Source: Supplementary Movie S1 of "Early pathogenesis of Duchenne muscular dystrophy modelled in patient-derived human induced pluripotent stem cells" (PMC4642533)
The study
The authors put a doxycycline-inducible MyoD gene (linked to mCherry) into human iPS cells from two DMD patients (DMD exon 44 or exons 46-47 deleted) and from unaffected controls, including one patient's father. Doxycycline turns the cells into skeletal muscle cells over about nine days, and the authors compare control and dystrophin-lacking cells.

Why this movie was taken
It is part of the tests of the functional properties of the differentiated myotubes, in which electric stimulation is applied to the culture. It is a single panel of transmitted-light imaging with a pink cast; no fluorescent marker is evident in the frames. There is no label, clock or scale bar in the frames seen. The caption does not say whether these are control or DMD cells, nor the frame interval, magnification, day of differentiation or when pulses are given. The paper's separate calcium assay used 12 V pulses at 0.2 Hz; it is not certain that these settings apply here.

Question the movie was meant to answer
How, if at all, do the differentiated muscle cells respond to electric stimulation?

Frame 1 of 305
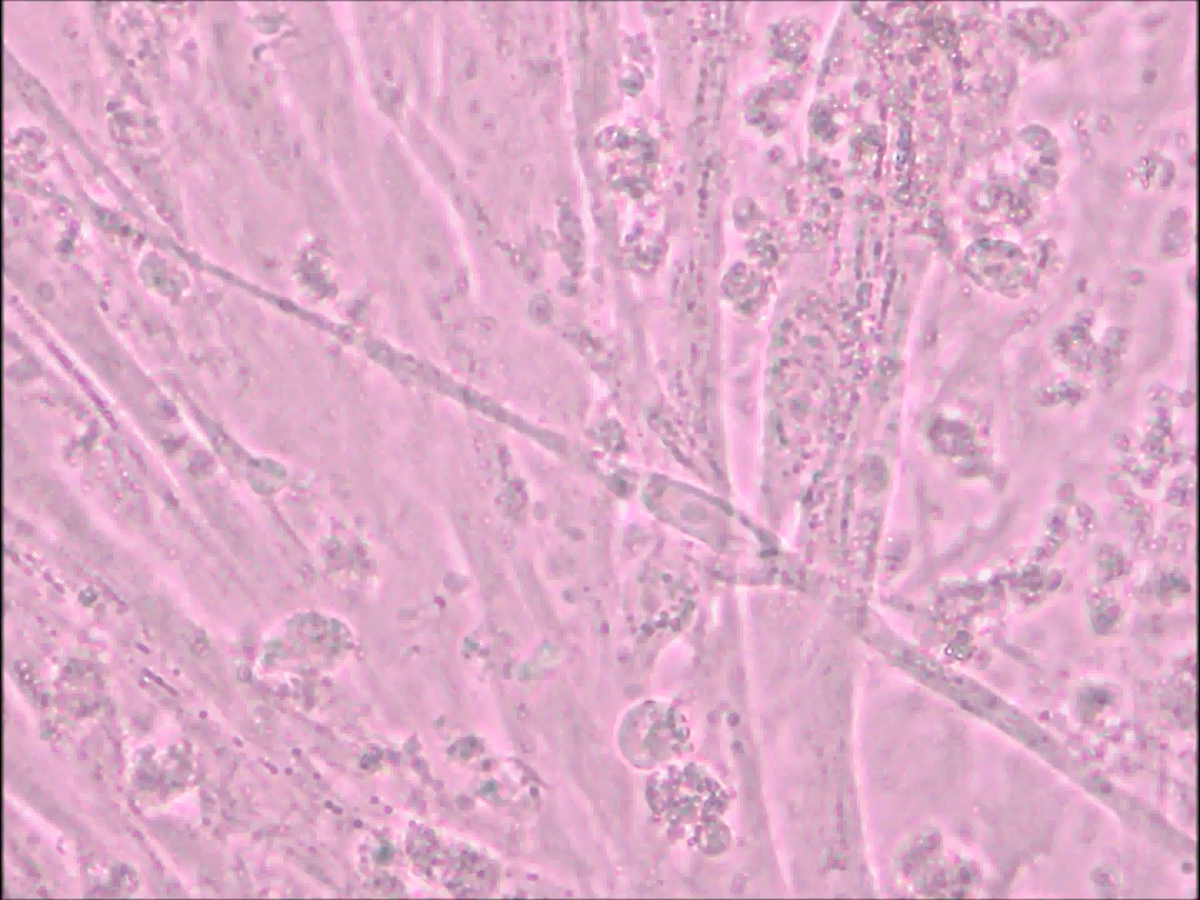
These human iPS cells, driven by MyoD, have become a culture of skeletal muscle cells: long, thin, roughly parallel myotubes lie over and between broad, flat cells. One slender myotube spans the whole field and swells midway around what is probably a nucleus with its nucleolus, while others run alongside it or converge on it. Rounded, granular clusters on top are probably dying cells and debris, common when forced differentiation kills cells that fail to convert; the strings of dark granules in some elongated cells could be vesicles or signs of stress.

In mature skeletal muscle, a depolarised membrane moves the voltage sensor Cav1.1, which opens RyR1 on the sarcoplasmic reticulum; released calcium binds troponin, myosin pulls on actin, and SERCA pumps the calcium back so the cell relaxes. Field pulses bypass the nerve and test whether that whole chain has been assembled. Dystrophin, which ties actin to the membrane, is not needed to start a twitch but protects the membrane under its load.

A single frame cannot show whether any cell is contracting, so it is not a safe resting reference: a twitch could already be in progress. I cannot resolve convincing striations, so sarcomere maturity remains open.

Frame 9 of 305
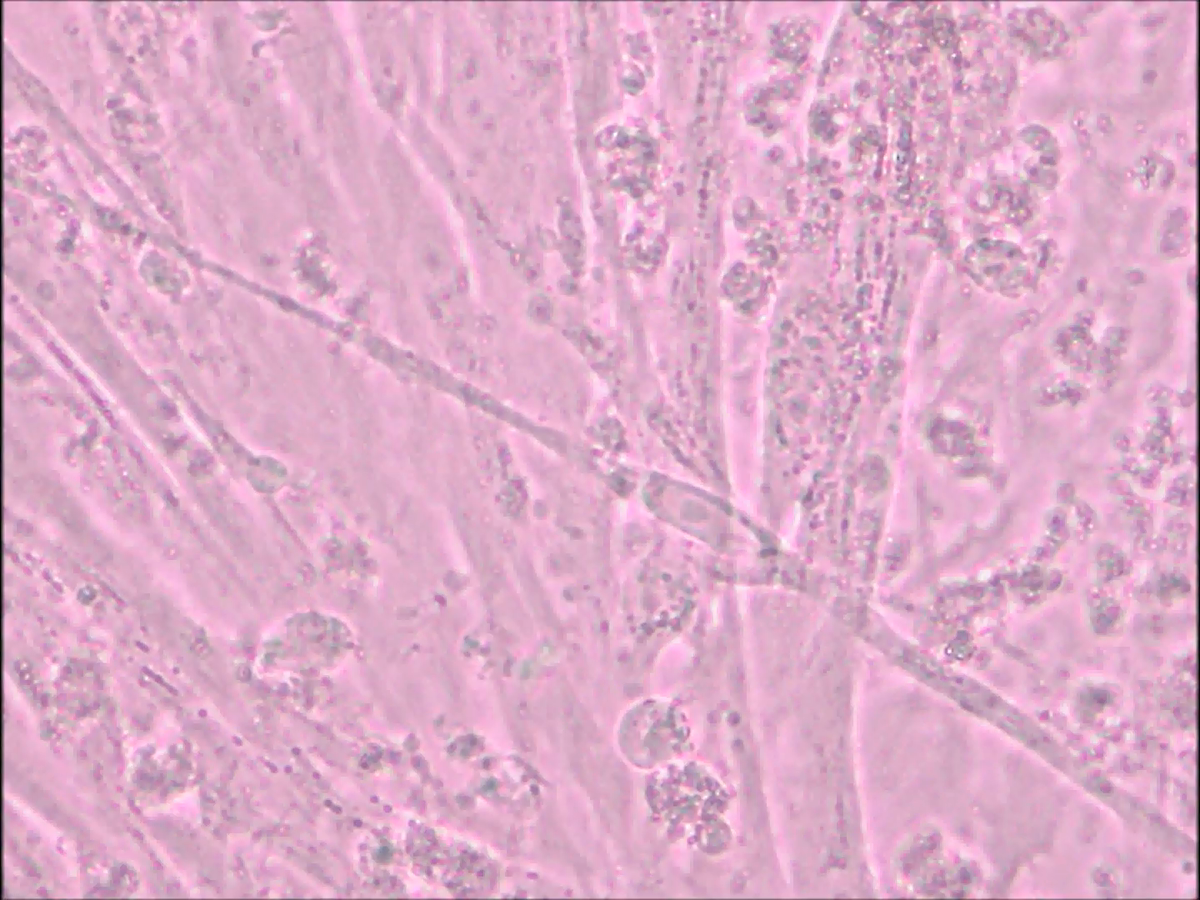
Muscle cells are contracting in these first frames, in two places. The junction where the granule-rich myotube meets the long fibre is drawn toward the broad, thin cell beneath it, and that cell's far part moves up to meet it. Tissue converging from both ends fits shortening of this broad cell itself, with myosin pulling once calcium has been released; the granule-rich myotube is probably only towed.

A second group then pulls. Cells crossing beneath the long fibre, on the side of its nuclear swelling away from the junction, move together toward their own end at the field's edge between frames 5 and 9, and they bow the long fibre sideways by a small part of its width. A fibre bent across its own axis is being dragged, not shortening. Cells on the far side of the junction stay still, which excludes drift of the dish.

The shifts are tiny, so excitation-contraction coupling appears to work but the force or freedom to shorten is limited. Whether a pulse triggered them cannot be told from one event.

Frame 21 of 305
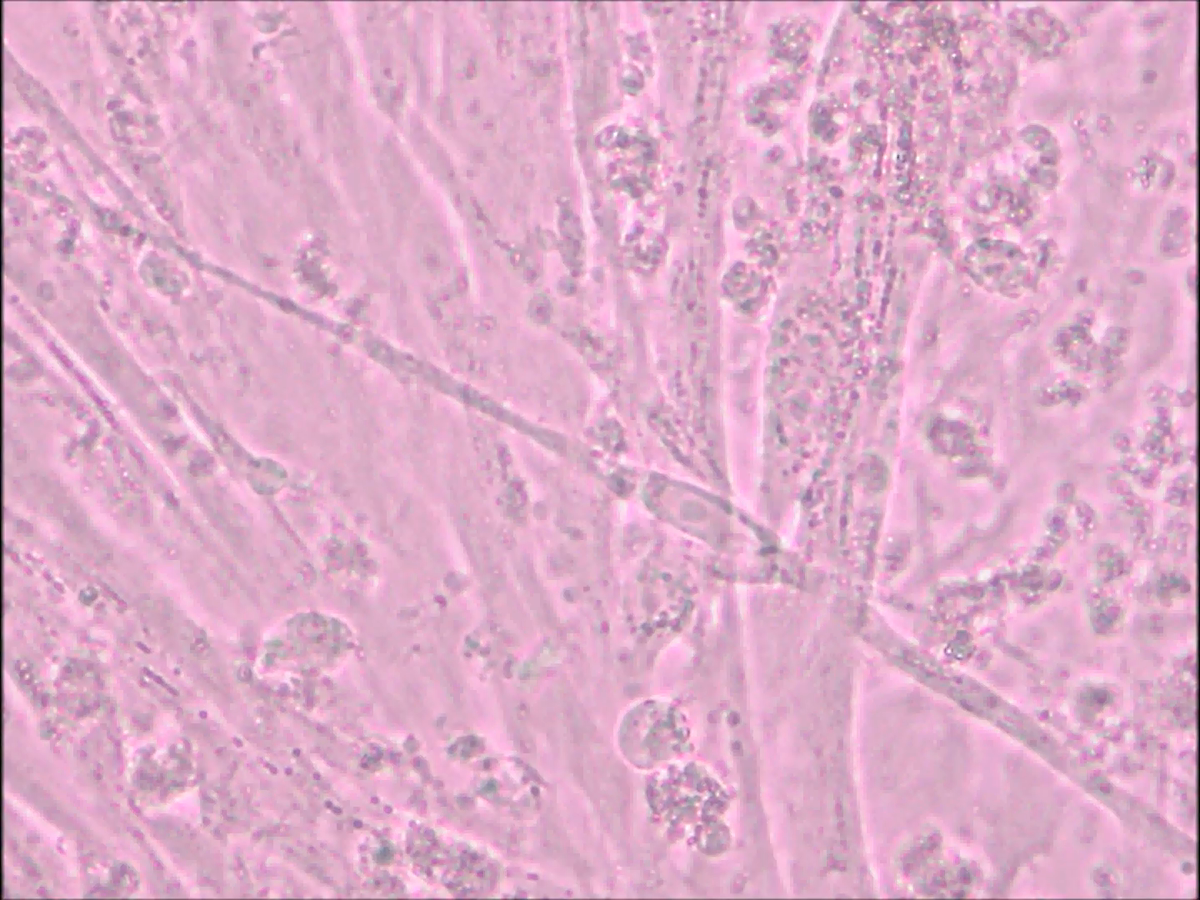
Both contracting groups relax in this interval. The junction and granule-rich myotube slide back from about frame 13 and are close to rest by frame 21, so the broad cell beneath them is letting go. The crossing cells hold their pull a little longer, then begin to release from about frame 17, and the bowed long fibre starts to straighten.

A brief hold followed by recoil is what a twitch should look like once SERCA clears calcium, cross-bridges detach and stretched attachments pull the tissue back. It argues against contracture or a cell losing its grip, neither of which would restore the earlier geometry. The crossing cells started later and are still partly displaced, so the two groups are separate contractile units, or one is excited slightly after the other. The picture updates only every fourth frame, too coarse to measure that lag well. Transmitted light reports only the mechanics; calcium is inferred.

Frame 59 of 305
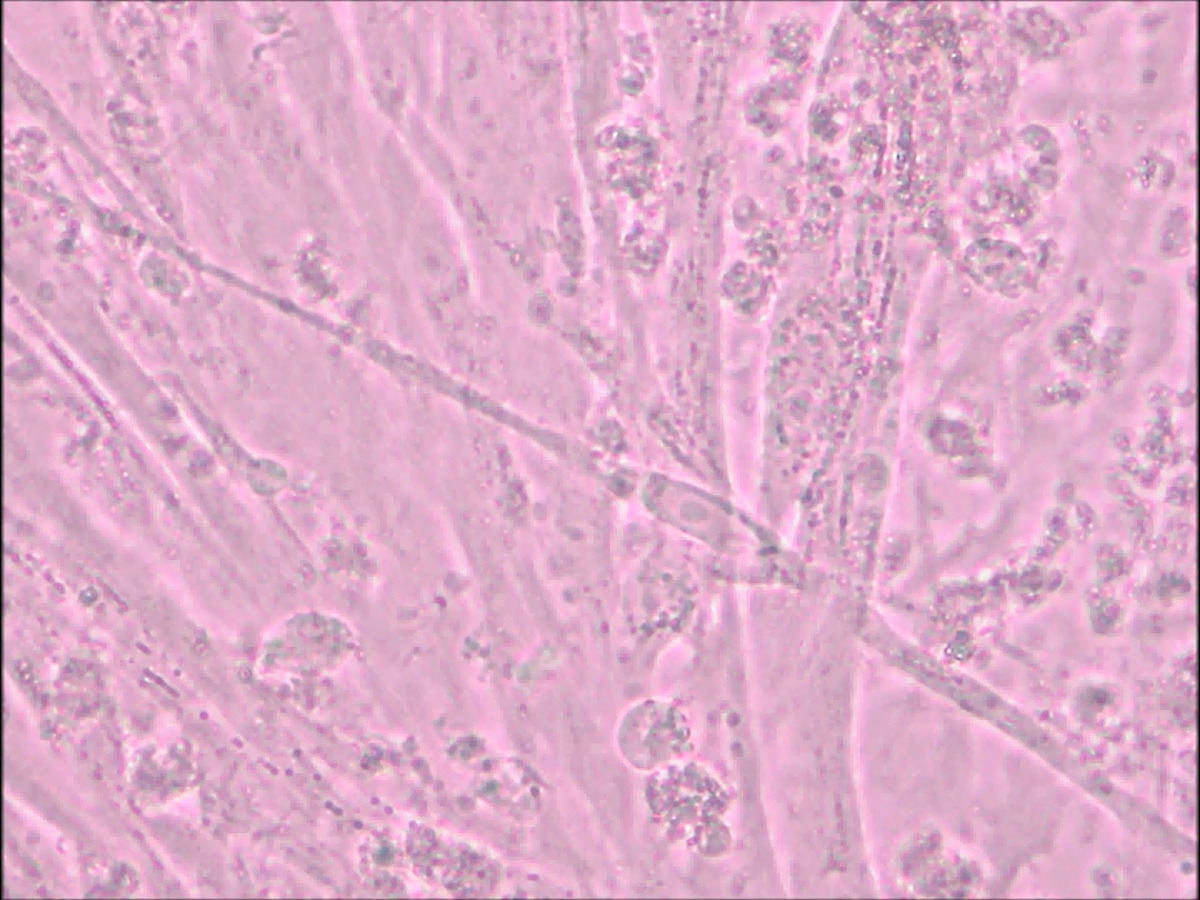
The broad cell beneath the junction twitches again, while the crossing cells stay relaxed. After the crossing cells finish releasing the long fibre, the junction and granule-rich myotube are drawn sharply toward the broad cell at frame 33, hold until about frame 40, and slide back to rest by about frame 50. The broad cell's lower part moves the opposite way, as in the first twitch, so this cell shortens between its two ends.

The long fibre barely bows this time. The group that pulled it sideways has therefore skipped this contraction, which shows it is not simply towed by the broad cell. Cells that have not recovered excitability, or that sit close to their firing threshold, could miss an event that excites a neighbour.

Fast shortening with slower, complete return fits calcium release followed by reuptake. By frame 59 all of these cells are at rest.

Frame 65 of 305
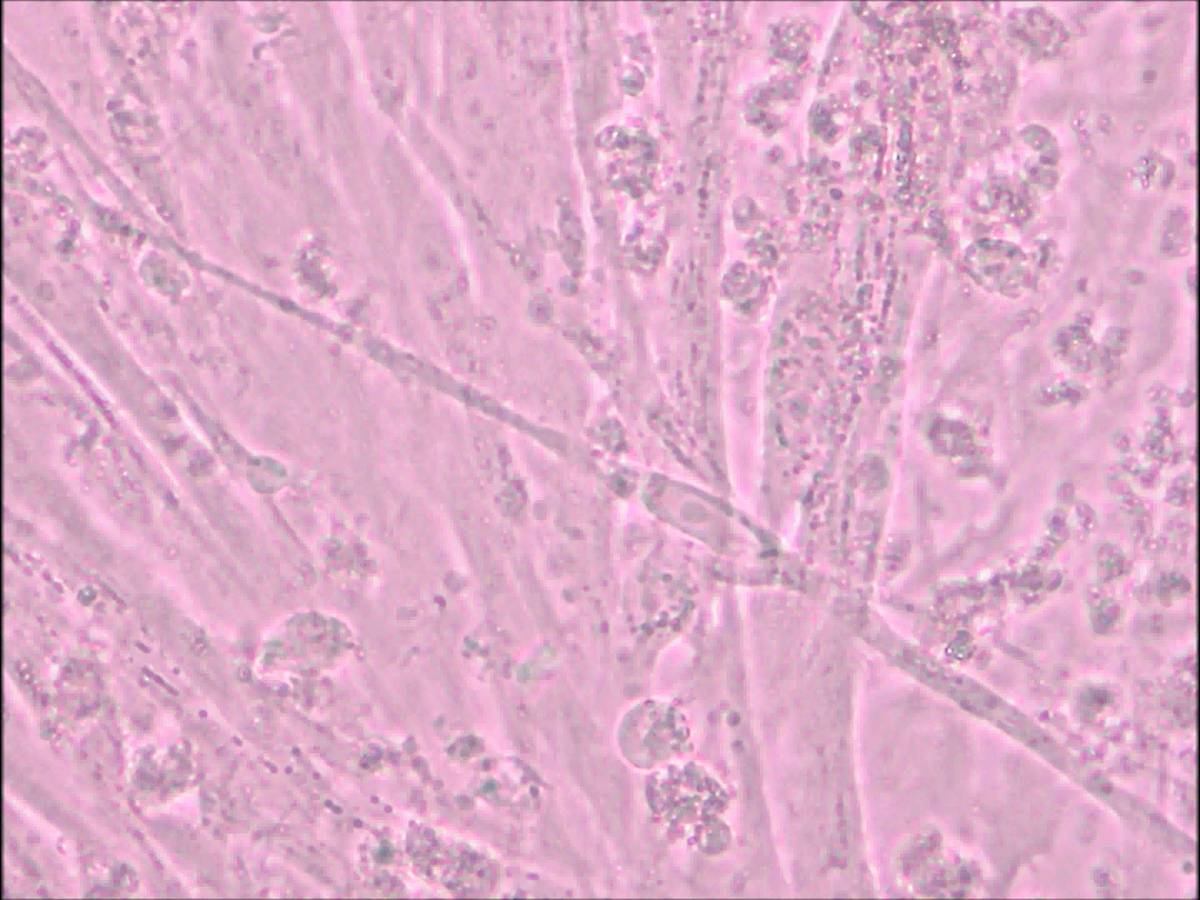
The broad cell beneath the junction begins its third twitch. The granule-rich myotube, the round body on it and the junction are drawn toward that cell at frame 61 and a little farther at frame 65, while the broad cell's opposite part moves toward them. The granule-rich myotube moves along its length with most displacement near the junction, which fits a cell being stretched by its neighbour more than one shortening itself.

The onset comes 28 frames after the previous one at frame 33, and the resting position was held in between. A repeated, stereotyped movement makes image flicker or random settling unlikely and is what regular pacing would produce. At frame 65 the crossing cells also begin to pull the long fibre sideways, one picture update after the broad cell, having skipped the previous twitch. A shared trigger, or excitation or tension passing from one group to the other, could explain that order.

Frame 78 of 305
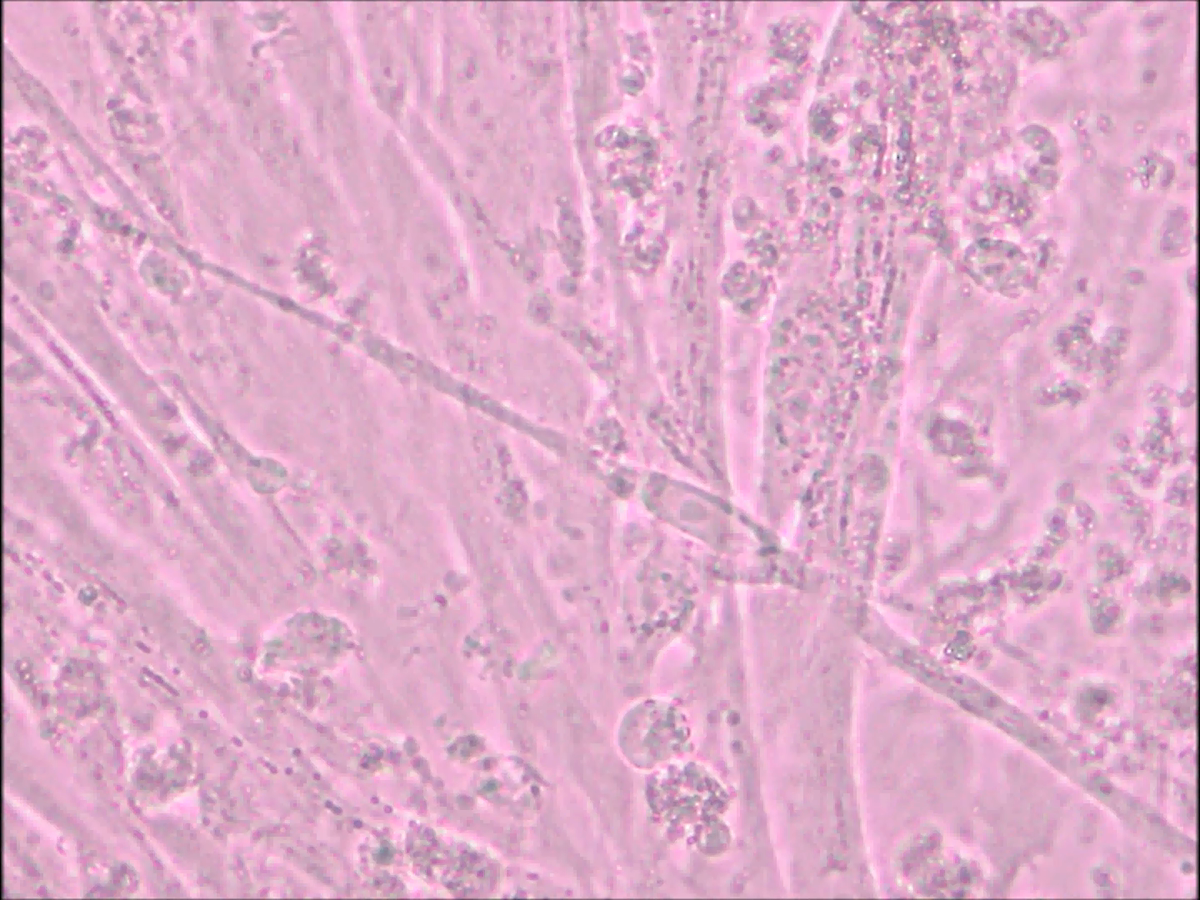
The muscle cells complete a shared twitch and start to relax. The crossing cells reach full pull at frame 69, bowing the long fibre sideways as they did near frame 9. The broad cell beneath the junction holds its shortening until about frame 72, and the junction and granule-rich myotube slide back by frame 77. The crossing cells let go slightly later, beginning at about frame 77.

The long fibre's nuclear swelling shows both pulls: it moves slightly toward the junction first, then is drawn the other way with the crossing cells. It behaves like a passive link between two contracting groups.

This is a clear relaxation stroke, as expected when SERCA returns calcium to its store and cross-bridges detach. The crossing cells have now contracted with the first and third twitches of the broad cell but not the second, so they may follow only every other event, perhaps because they recover more slowly.

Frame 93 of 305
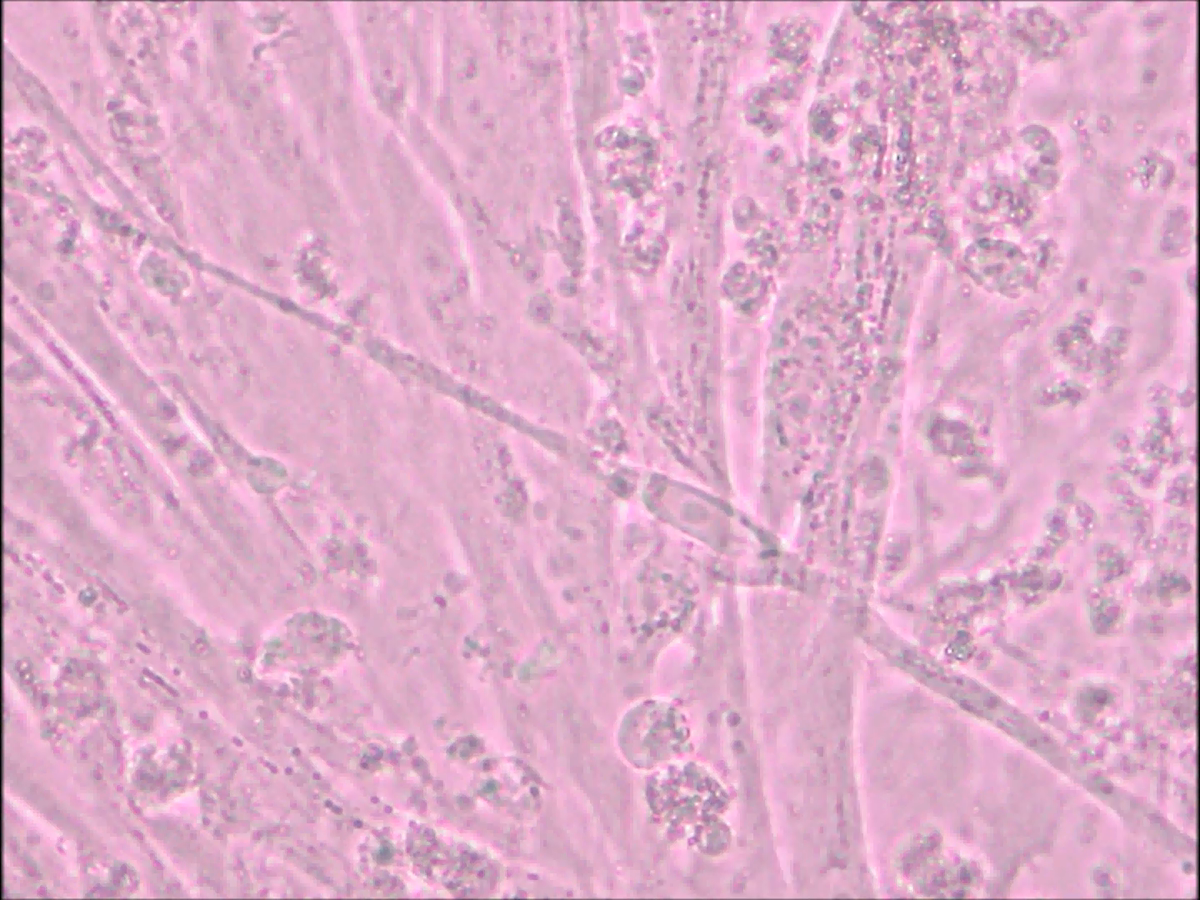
The cells finish relaxing, and at frame 93 the broad cell beneath the junction starts its fourth twitch. The long fibre straightens as the crossing cells release the last of their tension. Then the junction and the granule-rich myotube are drawn toward the broad cell in one step, by about the same amount as before.

The faint oblique streaks in that broad cell sharpen at the same moment. They become more marked with its twitches and fade as it relaxes, so they are probably folds or bundled filaments thrown up as its upper part is compressed, although sarcomeres cannot be resolved. This cell is therefore the likely source of the force.

The onset comes 32 frames after the last. Since the picture updates only every fourth frame, gaps of 28 and 32 frames fit a steady interval near 30. That regularity favours electric pacing, though a spontaneous oscillator could also be regular and no pulse marker is visible.

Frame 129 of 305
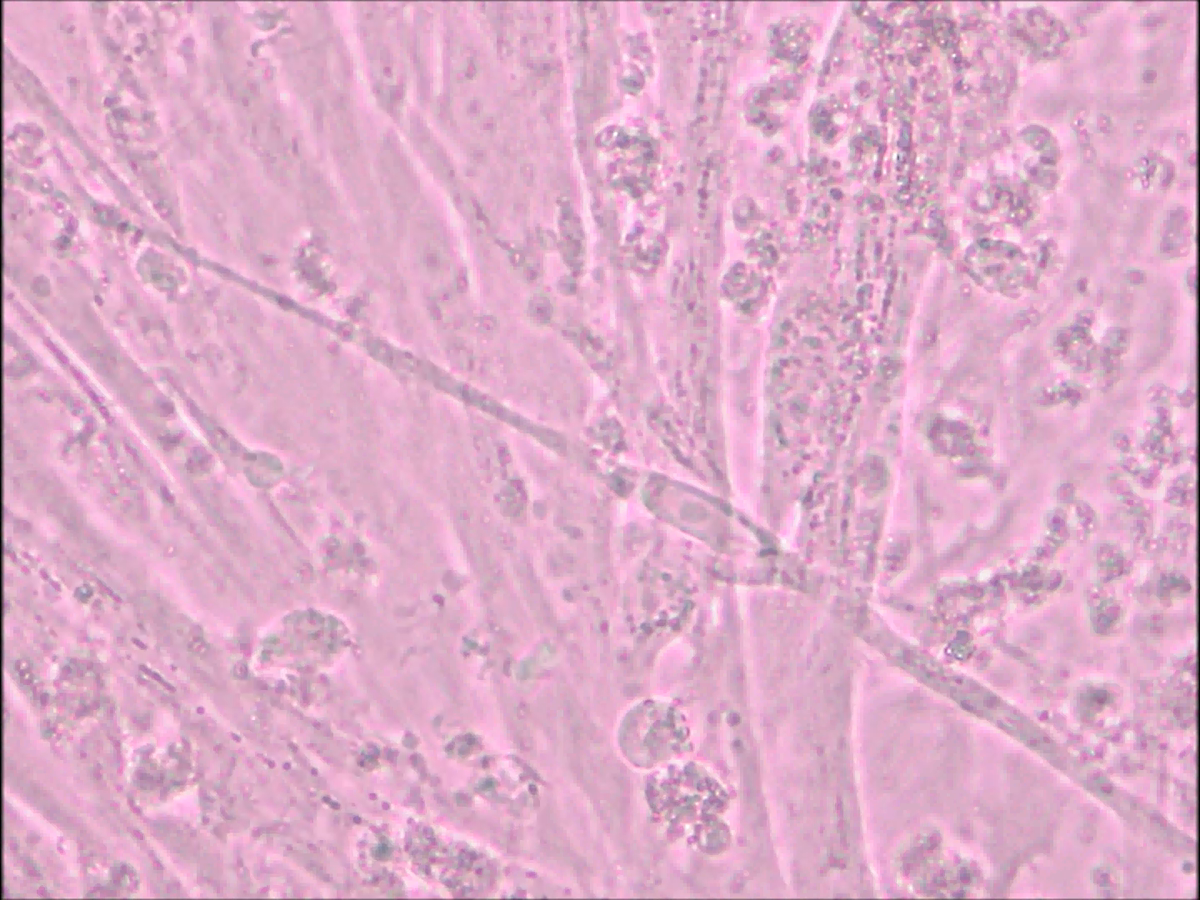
Three groups of muscle cells contract by the end of this interval. The broad cell beneath the junction relaxes from its fourth twitch by about frame 109, with the crossing cells again silent, and then twitches a fifth time at frame 121. The crossing cells join at 125 to 129, once more with every second twitch of the broad cell.

Between frames 125 and 129 a third group recruits. The parallel myotubes on the side away from the junction lurch along their axis toward the near edge of the field, carrying the slender cell's swollen body, the nucleus-like bodies in the broad myotube and nearby dying cells. This is by far the largest movement so far. It fades with distance toward the junction, so the force probably arises near or beyond that edge.

These myotubes had only been tugged slightly before. Their late entry at the same phase as the others fits a shared trigger reaching threshold in cells that usually fail to fire, but a spontaneous contraction that happened to coincide is possible.

